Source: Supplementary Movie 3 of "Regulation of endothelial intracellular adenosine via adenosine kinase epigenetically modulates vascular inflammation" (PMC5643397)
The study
The authors ask whether adenosine inside endothelial cells, and the enzyme adenosine kinase (ADK) that breaks it down, play a part in vascular inflammation. They compare mice lacking ADK in endothelial cells with control littermates.

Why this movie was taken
It belongs to a set of four (control or knockout mice, with or without TNF-α, a pro-inflammatory cytokine). By its caption and file order, this one is a control mouse (ADK WT, floxed Adk without Cre) injected intraperitoneally with murine TNF-α (10 µg/kg). Four hours later the cremaster muscle of the anaesthetised mouse was exteriorised, superfused with warm buffered saline and filmed by intravital microscopy (40× saline immersion objective, NA 0.75). The methods say postcapillary venules were recorded. Single greyscale panel; no fluorescent marker is described. No clock or scale bar is visible in the frames supplied, and the frame interval is not stated. In the study, a leukocyte counted as adherent if it stayed attached longer than 30 s.

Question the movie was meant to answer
How do leukocytes behave in relation to the venule wall in a TNF-α-treated control mouse?

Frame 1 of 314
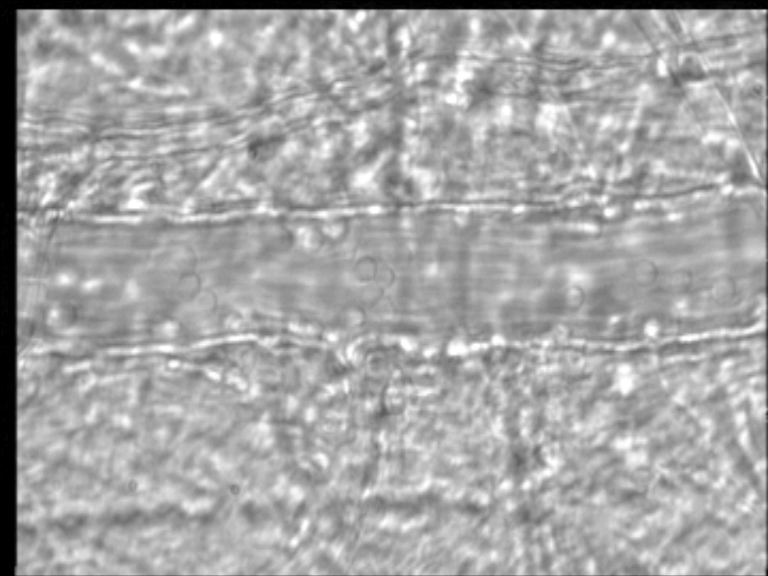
A postcapillary venule runs through the cremaster muscle, its thin endothelial walls enclosing a lumen that drains blood from the capillaries. In these vessels, leukocytes normally leave the stream by tethering and rolling on selectins, then stop when chemokines activate their integrins to grip endothelial ICAM-1 and VCAM-1. TNF-α switches on much of this endothelial adhesion machinery within hours, so four hours after injection the wall is expected to be sticky. This control mouse keeps endothelial ADK, which phosphorylates adenosine to AMP and keeps intracellular adenosine low; it sets the inflamed baseline against which loss of the enzyme can be judged.

Blood is probably flowing: red cells blur into streaks along the vessel axis, whereas individual round cells stay sharp enough to resolve, as slow or stationary leukocytes would. Two sit side by side against one wall and others lie along the opposite wall. Faint rings over mid-lumen are probably leukocytes on the endothelium nearest or farthest from the objective, seen face-on, rather than cells free in the stream. The venule therefore already looks populated with wall-associated leukocytes, but without labels their subtype is unknown, and one frame cannot separate rolling from firm adhesion or show flow direction. Bright bodies just outside the wall cannot yet be called emigrated leukocytes.

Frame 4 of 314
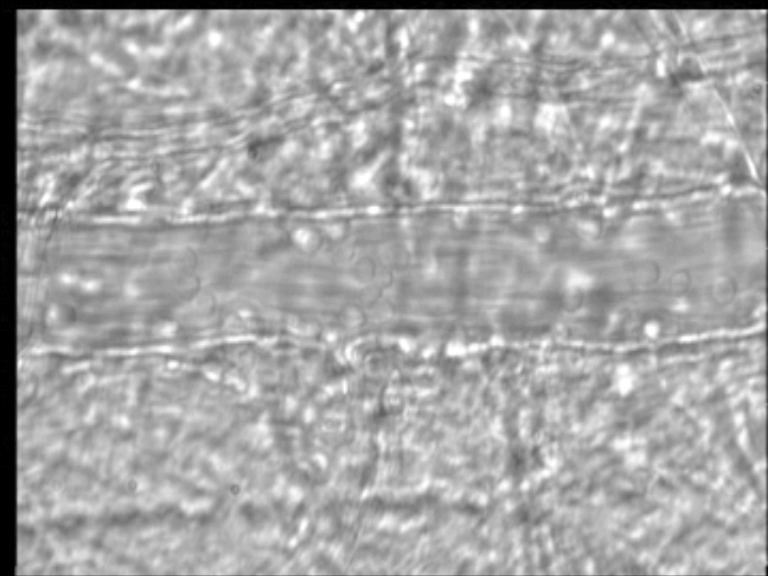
Most wall-associated leukocytes keep their places while blood streams past them, so their bonds with the endothelium are withstanding the shear. The pair against one wall, the bright cell on the opposite wall and the faint rings over mid-lumen barely shift, although the streaks of flowing red cells change between frames. This strengthens the reading that the rings are leukocytes held on the near or far endothelium rather than cells in free flow.

Farther along the same wall as the pair, two round cells resolve close to the endothelium, one of them where there had been an elongated bright streak. Both then stay at nearly the same sites, and each can be matched to a body already there in the first frame. They were therefore probably on the wall from the start, with a changing outline, rather than newly captured. Attachment this brief could equally be very slow rolling on selectins or firm integrin grip. Because the frame interval is unknown, none yet meets the 30 s adhesion criterion, and no crossing of the wall is seen.

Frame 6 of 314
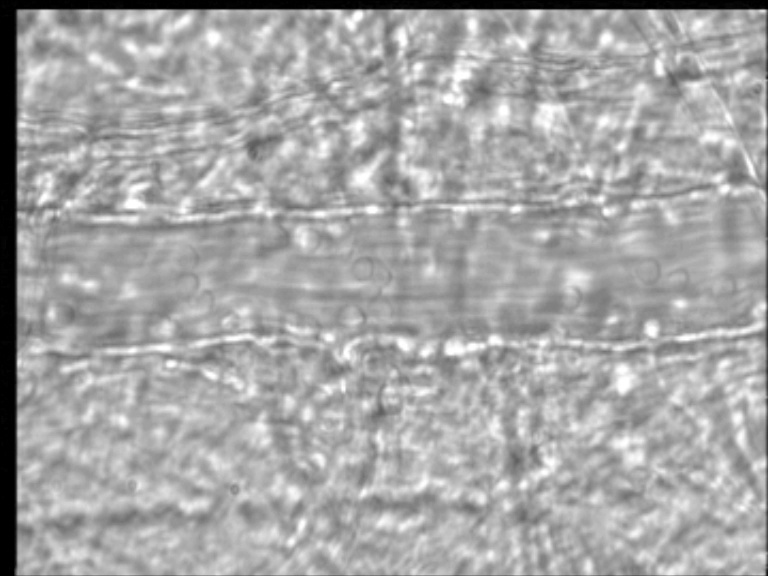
Some leukocytes are gripping the endothelium without moving while others already seem to be rolling along it very slowly. The brighter member of the original pair and a mid-lumen ring beside a fainter one have kept exactly their sites since the start, as firm, probably integrin-mediated bonds would allow. Its partner in the pair and another mid-lumen ring farther along have edged the same way along the vessel by about a quarter of a cell diameter, and the bright cell on the opposite wall by slightly less. Tissue movement would carry held and moving cells together, so this difference is probably real, with selectin bonds forming at the front of each cell as others break behind it.

Farther along the pair's wall, the two recently resolved cells stay close to their sites although one of them blurs. Its outline is changing, but nothing shows its bonds breaking or the cell leaving. No leukocyte visibly crosses the endothelium.

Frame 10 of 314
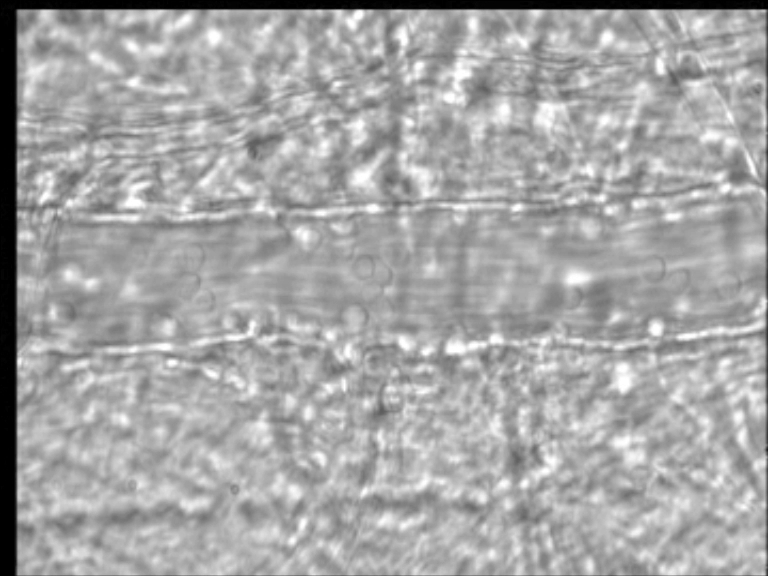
Slow rolling continues beside firm attachment. The bright cell on the opposite wall, the fainter member of the original pair and a mid-lumen ring farther along each advance again in the same direction, by about a fifth of a cell diameter over these four frames. The brighter member of the pair and the steady mid-lumen rings do not move. Tissue movement cannot explain cells that travel past others that stay, so the slow creep along the endothelium is real, at a pace far below that of the streaming blood. Rolling on selectins, slowed by partly engaged integrins, fits best; crawling is possible, but would not by itself require a shared heading.

Farther along the pair's wall, a round leukocyte regains a clear outline at the site where it had blurred. The same cell has most likely changed focus or orientation as it turns, so neither a release nor a new capture needs to be invoked. No leukocyte visibly crosses the wall.

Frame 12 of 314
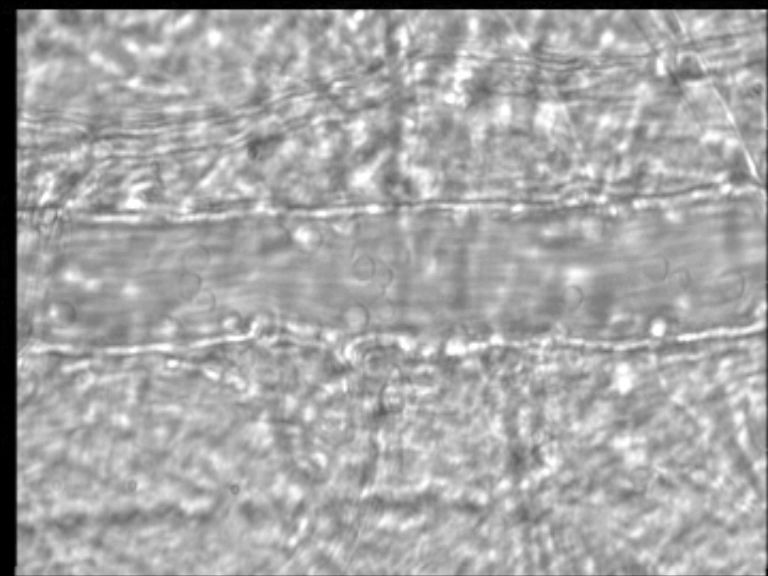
The advance of the slow leukocytes has now added up to a visible distance. Since the start, the fainter member of the original pair has moved along its wall by about half a cell diameter, a mid-lumen ring farther along by slightly more, and the bright cell on the opposite wall by about a third, all in the same direction. The brighter member of the pair and several steady rings have not moved. Rolling cells are turning over their bonds under flow, whereas the stationary ones are probably held by integrins, although the unknown frame interval still prevents any of them being scored as adherent.

Farther along the pair's wall, the recently resolved leukocyte blurs again without leaving its site. Repeated loss and return of outline at one place fits a cell turning or bobbing through focus, so I would not count it as an arrest or a detachment. No leukocyte visibly crosses the wall.

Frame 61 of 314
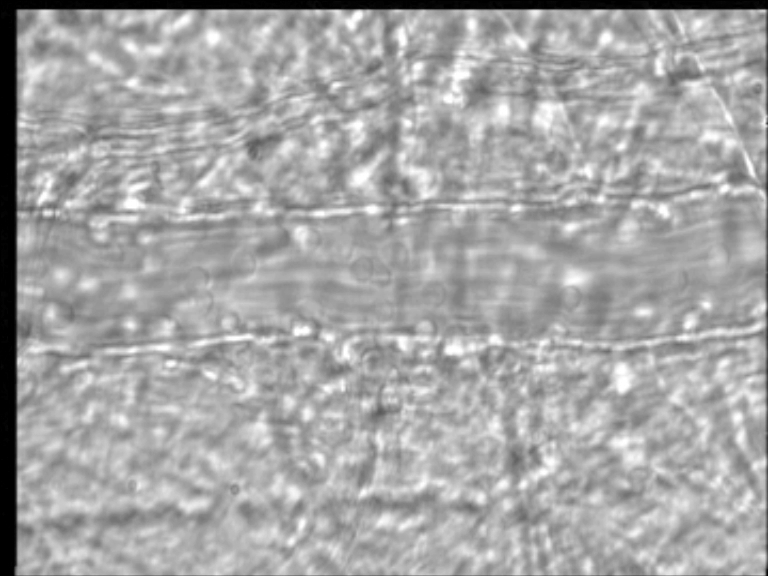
Leukocytes are rolling slowly along the inflamed endothelium, all in one direction, past a few that hold fast. The original pair has separated because one member stayed and the other rolled on: the brighter cell keeps its exact site, while its partner has advanced by nearly two cell diameters. The bright cell on the opposite wall has travelled about one and a half diameters and one mid-lumen ring nearly three, so neither was firmly held. Rollers are pushed by the blood, so this shared heading is probably downstream.

The group now lying against the opposite endothelium contains a leukocyte that came from about two diameters back along that wall, and another roller has come along the pair's wall behind the held cell. These are cells passing through, rather than fresh captures from the stream. In TNF-α-treated cremaster venules, β2 integrins help brake selectin-mediated rolling (PMC8417109), which would suit such a pace, although no molecule is visible here. The brighter pair member and the steadiest mid-lumen rings still withstand the flow at the same sites. No wall crossing is visible.

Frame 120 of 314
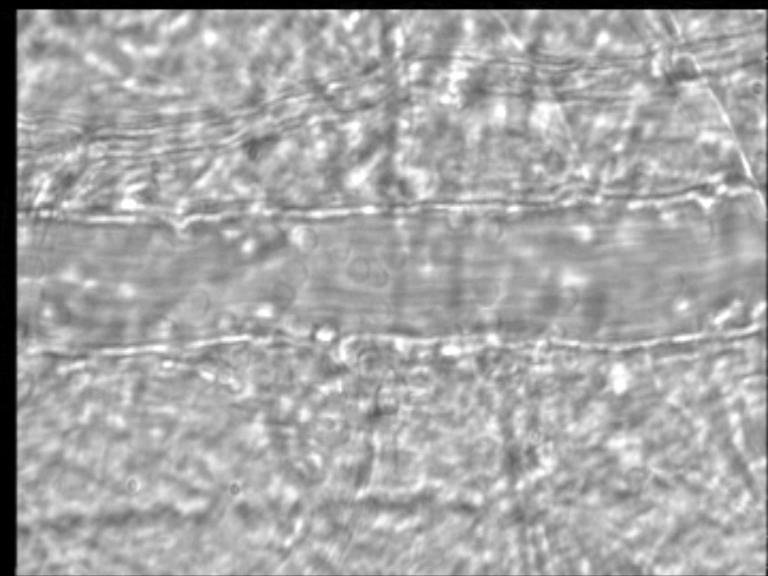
Rolling carries a procession of leukocytes along the inflamed wall, and individual cells can be followed the whole way. On the original pair's wall, one roller advances by almost four cell diameters and another, farther along, by about two. Each is seen at the end of the interval as a pointed body where the bright wall line bends into the lumen. The point travels with the cell, so it belongs to the leukocyte and its contact with the wall, perhaps drawn out by its tethers, and is not a fixed bulge of endothelium.

The two smaller bright bodies now just behind the held member of the pair have each rolled about four diameters to get there. The held cell has not moved. On the opposite wall, the bright roller advances by about one and a half diameters and stretches into an elongated shape as it goes, whereas a mid-lumen cell covers about six. This wide range of speeds, with one shared heading, fits rolling on a patchily adhesive surface better than crawling, which can run with or against flow (PMC10503216). No crossing is seen.

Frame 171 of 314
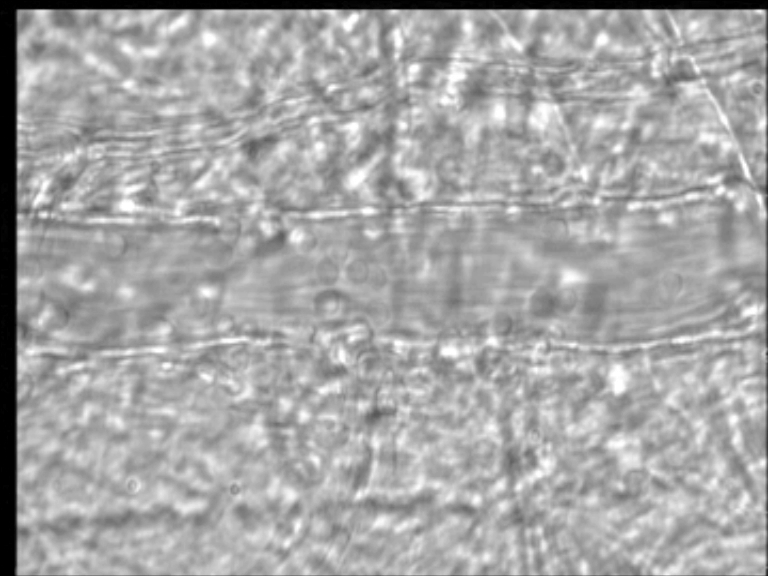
Rolling has turned into near-arrest for one leukocyte. A cell on the endothelium beside the wall opposite the original pair had been rolling steadily; over this interval it covers less than half a cell diameter and holds its round outline at one place. That is the step at which integrins would be expected to take over from selectins, although the molecules are not seen. A mid-lumen ring also slows as it comes up beside the steady rings, so these held cells may mark a more adhesive patch or be slowing others.

Other leukocytes keep rolling in the same direction. One slips past the held member of the pair, gaining nearly five diameters overall, without dislodging it. Both pointed bodies on the pair's wall have moved on by one to two diameters, and the wall line straightens behind them, so they were passing cells. The crowded group on the opposite wall is also a roller seen a little farther along, and the elongated pair beyond it is reaching the end of the visible segment. Local crowding therefore comes from traffic and does not show that capture exceeds release. No crossing is visible.

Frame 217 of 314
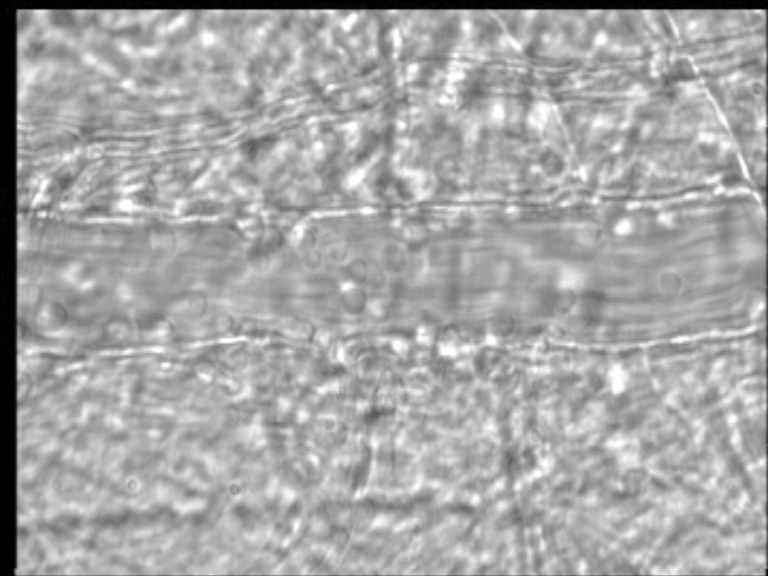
Leukocytes roll at uneven speed, running where bonds are few and braking where they are many. A bright mid-lumen cell first skips about four cell diameters in ten frames, then slows to a steady roll as it reaches the group of held rings, one of which stays still beside it. On the wall opposite the original pair, a roller makes a similar quick run before slowing; its departure thins the crowd noted there.

A second leukocyte now squeezes past the held member of the pair, between that cell and the wall. As it passes, its bright edge joins the held cell to the endothelial line, so the line appears to bend into the lumen. The bend is therefore a passing roller overlapping a stationary cell, and gives no sign that the held cell is flattening or starting to emigrate. Farther along the same wall, the projecting body is another roller, which has come on by more than two diameters, and the bright cell beyond it is the slowest one, gaining less than a diameter. A further ring has come to rest, or nearly so, upstream of the steady ones. No wall crossing is visible.

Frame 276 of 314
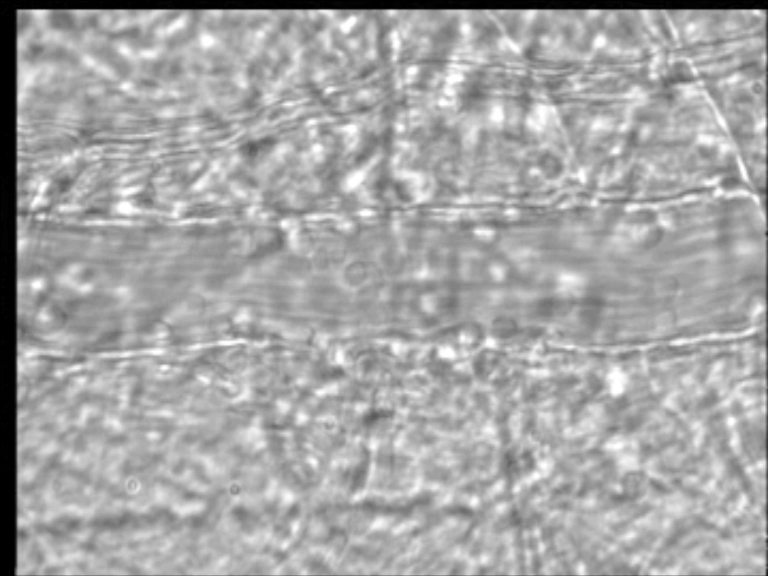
One rolling leukocyte loses its grip, is swept forward and is caught again. The bright mid-lumen cell that had been passing the held rings creeps on until late in the interval, then jumps more than three cell diameters in about four frames and at once returns to slow rolling. Its track ends just as the new bright body appears ahead of it, so it is almost certainly one cell whose bonds failed and re-formed. The fainter patch left behind has been there since the start and did not move, so it is not a partner cell. The jump follows the rollers' shared heading, which supports that heading as downstream.

The leukocyte that squeezed past the held member of the pair has emerged beyond it and rolled on, removing the apparent bend, while the held cell stays round at its site. A roller farther along that wall advances by about three diameters, and others on the opposite side by one to five. Beside the steady rings, recently arrived rings have slowed almost to rest. Stationary neighbours rule out tissue movement as the cause. No wall crossing is visible.

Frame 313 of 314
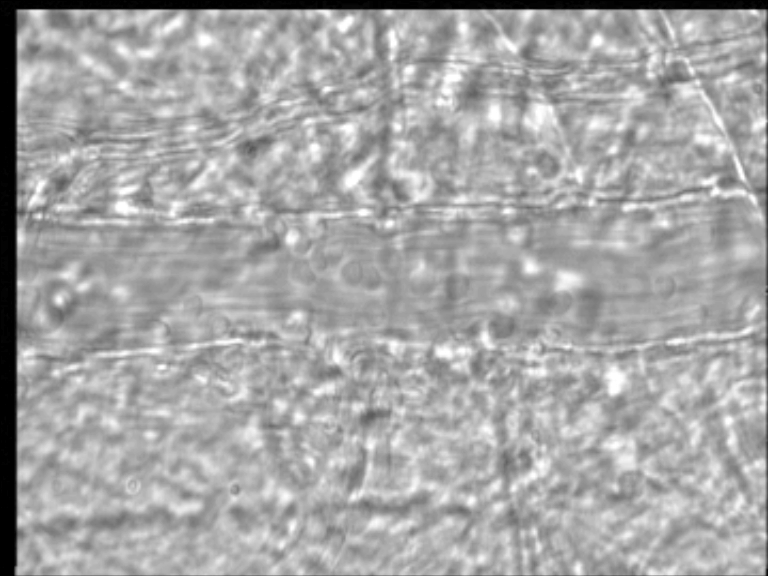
Leukocytes are still rolling slowly, all the same way, past others that hold fast. Since the previous frame discussed, a bright bead on the original pair's wall has advanced by about two cell diameters, the recaptured mid-lumen cell by one and a half, a body beside the opposite wall by just over two, and another mid-lumen cell by more than three after a brief run. The brighter member of the pair and the steady mid-lumen rings have kept their sites since the first frame, and the cell that stopped beside the opposite wall remains almost still, so tissue drift cannot explain the motion.

The shared heading and stop-and-go pace make slow rolling much likelier than crawling. Selectin bonds braked by partly activated integrins would produce this, but no molecule is reported here. The rings gathered beside the steady one had rolled in and slowed there.

The control venule thus ends with many rollers, a few firmly held cells and no visible emigration. Every sixth frame nearly repeats its neighbour, as 25-per-second video stored at 30 would, so the clip probably lasts only about ten seconds, too short for any cell to meet the 30 s criterion.

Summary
In inflamed venules, leukocytes usually tether and roll on selectins, then grip ICAM-1 and VCAM-1 through activated integrins. TNF-α raises much of this endothelial adhesion machinery within hours. Molecules are not visible here; the movie shows only the resulting cell behaviour.

The main event is continuous slow rolling. From frame 1, at least a dozen leukocytes travel along the walls and over mid-lumen, all in one direction, while red cells blur into streaks. Typical rollers advance about four to five cell diameters per hundred frames; the slowest manages two and the fastest about nine. A few cells do not move: the brighter member of the original pair and at least two mid-lumen rings keep their sites from first frame to last. One roller slows almost to a stop around frames 115–150 and stays. Others skip ahead when their grip fails, most clearly at frames 272–276. Pointed bodies, crowding and a bend in the wall line at frames 61–217 are rollers passing or overlapping held cells. The tissue slides sideways by about half a cell diameter over the movie; the rolling remains after this is removed. Some bright patches over the lumen never move and are probably out-of-focus tissue. No emigration was seen.

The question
In this TNF-α-treated control venule, most interacting leukocytes roll slowly along the wall and a minority hold still against the flow; rolling, slowing to near-arrest, release and recapture are all seen. No cell can be scored as adherent by the 30 s criterion. The frame interval is not stated, but every sixth frame nearly repeats, as 25-per-second video stored at 30 would, so the clip probably runs in real time for about ten seconds, and typical rollers then move a little over one cell diameter per second. In the companion movie of an untreated control, traced rollers cover the same image distance two to three times faster, which fits TNF-α slowing them. The TNF-α-treated knockout movie also shows rollers, at an intermediate speed. With one vessel each and unmatched flow, neither comparison shows what ADK does to rolling or adhesion.

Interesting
Rollers slow and gather beside the steady mid-lumen rings: several arrive between frames 120 and 276 and almost stop there, while others pass. This could be a patch rich in adhesion molecules, or held leukocytes obstructing and recruiting others. Confidence is moderate. Label ICAM-1, E-selectin and leukocytes, and map where rollers brake over several minutes.

At frames 272–276 a roller jumps more than three diameters and is caught again at once. Its bonds probably failed together and re-formed downstream. Confidence is high for the jump and moderate for the cause. Film faster with labelled leukocytes, then block E-selectin, P-selectin or the β2 integrins LFA-1 and Mac-1 and compare skip lengths.

Near frame 217 a rolling leukocyte squeezes between a held cell and the wall without dislodging it, so that cell's grip survives contact as well as flow. Confidence is high for the passage, but depth is not resolved. Image labelled cells in three dimensions, for long enough to test whether the held cell later emigrates.

